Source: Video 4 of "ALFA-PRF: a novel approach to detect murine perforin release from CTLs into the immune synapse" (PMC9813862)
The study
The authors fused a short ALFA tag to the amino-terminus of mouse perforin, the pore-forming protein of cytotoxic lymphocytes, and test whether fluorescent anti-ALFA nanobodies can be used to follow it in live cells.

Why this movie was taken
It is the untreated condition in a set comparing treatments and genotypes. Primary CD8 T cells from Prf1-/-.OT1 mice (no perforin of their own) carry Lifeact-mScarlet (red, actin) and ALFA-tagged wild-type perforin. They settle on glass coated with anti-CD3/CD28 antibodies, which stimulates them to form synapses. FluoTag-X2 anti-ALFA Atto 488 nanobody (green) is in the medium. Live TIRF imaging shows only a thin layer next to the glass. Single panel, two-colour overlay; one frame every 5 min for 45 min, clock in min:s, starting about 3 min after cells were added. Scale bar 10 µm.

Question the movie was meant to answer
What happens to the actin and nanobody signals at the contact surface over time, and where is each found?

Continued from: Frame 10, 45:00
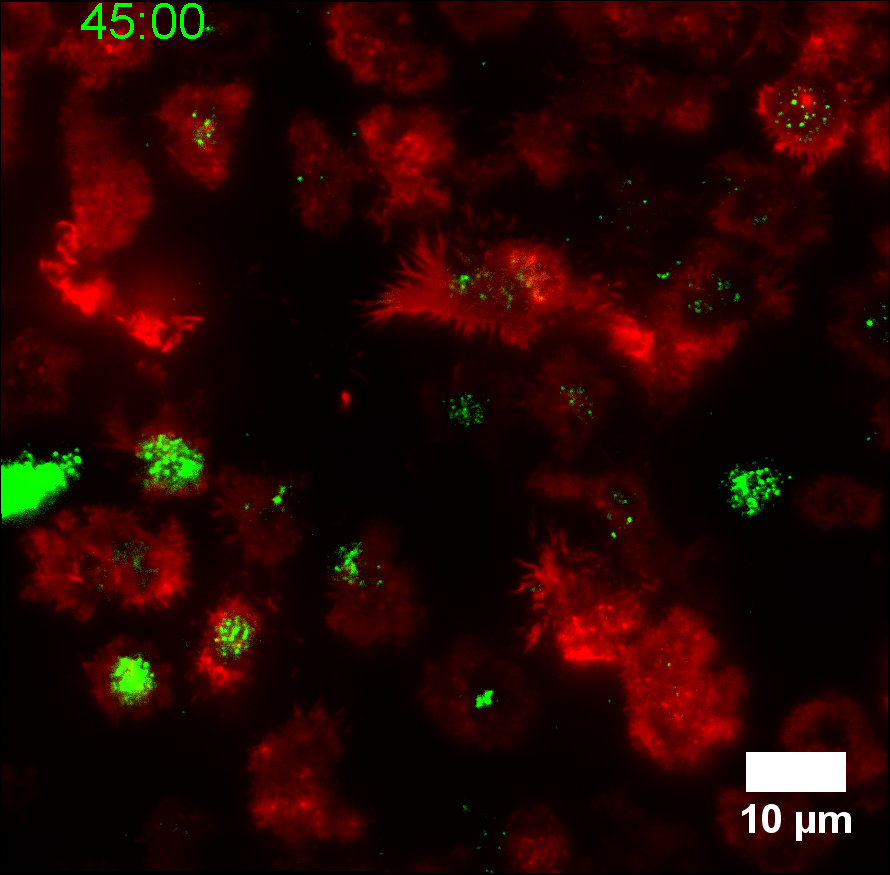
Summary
Cytotoxic T cells treat the anti-CD3/CD28 glass as a target: they adhere, spread, form actin rings and fuse lytic granules at the enclosed membrane. Nanobody should bind ALFA-perforin only where it meets the medium. At 00:00 one cell already had a Lifeact ring and central puncta, so release had probably begun within about 3 min of contact. By 05:00–10:00 many cells had spread, and several lower-left cells had dense central patches. New releases continued to about 35:00, some abrupt (20:00) and others adding a few puncta at a time; the upper secretor gained a second labelled field at 15:00. In a ring beside the upper secretor, nearly empty at 25:00, puncta appeared by 30:00, so ring formation came first. From 40:00 few new sites appeared, and by 45:00 several contacts had lost about half their label while others were steady. Actin kept remodelling: centres refilled and recleared, and many rings became dim or irregular. The saturated cells separated and tore into fragments, and the far-left mass widened until it ran past the field edge at 40:00, possibly a leaky cell.

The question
The movie answers this largely. Nanobody collects in a central patch, usually within actin-poor membrane, while Lifeact forms the surrounding ring and edge protrusions (00:00, 10:00, 25:00). Some patches overlap Lifeact, notably in the upper secretor. Labelled contact area outside the far-left mass rises to a plateau at 35:00–40:00, then falls by nearly a fifth, while Lifeact dims from 15:00. Ring formation preceded visible nanobody in some cells (05:00–10:00, 25:00–30:00), but not every ring gained label. The study's companion movies strengthen the reading: empty-vector cells form rings without nanobody patches, so trapping under a ring does not explain the signal, and cells pre-incubated with nanobody and then washed gain none at their contacts, so the label comes from the medium. EGTA also abolishes it, as expected for calcium-dependent exocytosis, although EGTA could also stop perforin binding membrane. In a companion movie of one cell at 5 s intervals, lasting central clearing begins near 195 s and the first nanobody appears near 405 s, an order that 5 min sampling cannot resolve here. Lifeact saturation still hides small gaps.

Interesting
Nanobody puncta stay discrete for tens of minutes, nearly unchanged in the Lifeact-negative patch at right from 25:00 to 45:00. Perforin may remain in granule matrix or in particles, as reported for supramolecular attack particles (PMC7519227), although replenishment is possible. I am moderately sure it is retained. Pulse-chase with two nanobody colours, then cell removal and thrombospondin-1 staining, would test this.

Several of the strongest nanobody patches lie in dim or Lifeact-negative contacts, whereas the brightest actin contacts often show few puncta. High Lifeact could impair secretion, or expression of the two constructs could differ. I am unsure, because saturation masks label and cells are few. Per-cell quantification with total perforin and surface CD107a would separate these.

Central actin and exposed perforin are only loosely linked. In one lower-left cell, central Lifeact fell by more than half from 25:00 to 30:00 with nanobody nearly unchanged, and from 30:00 to 35:00 the fast gainer's nanobody tripled while Lifeact beneath it rose. Where both signals rise or fall together (20:00, 45:00), changing closeness of contact could explain it. Clearing may be permissive without setting release rate. I am moderately sure of the fluctuation, less of its meaning. Unsaturated TIRF at about one frame per second with a pH-sensitive granule reporter and a membrane marker for contact distance would test it.

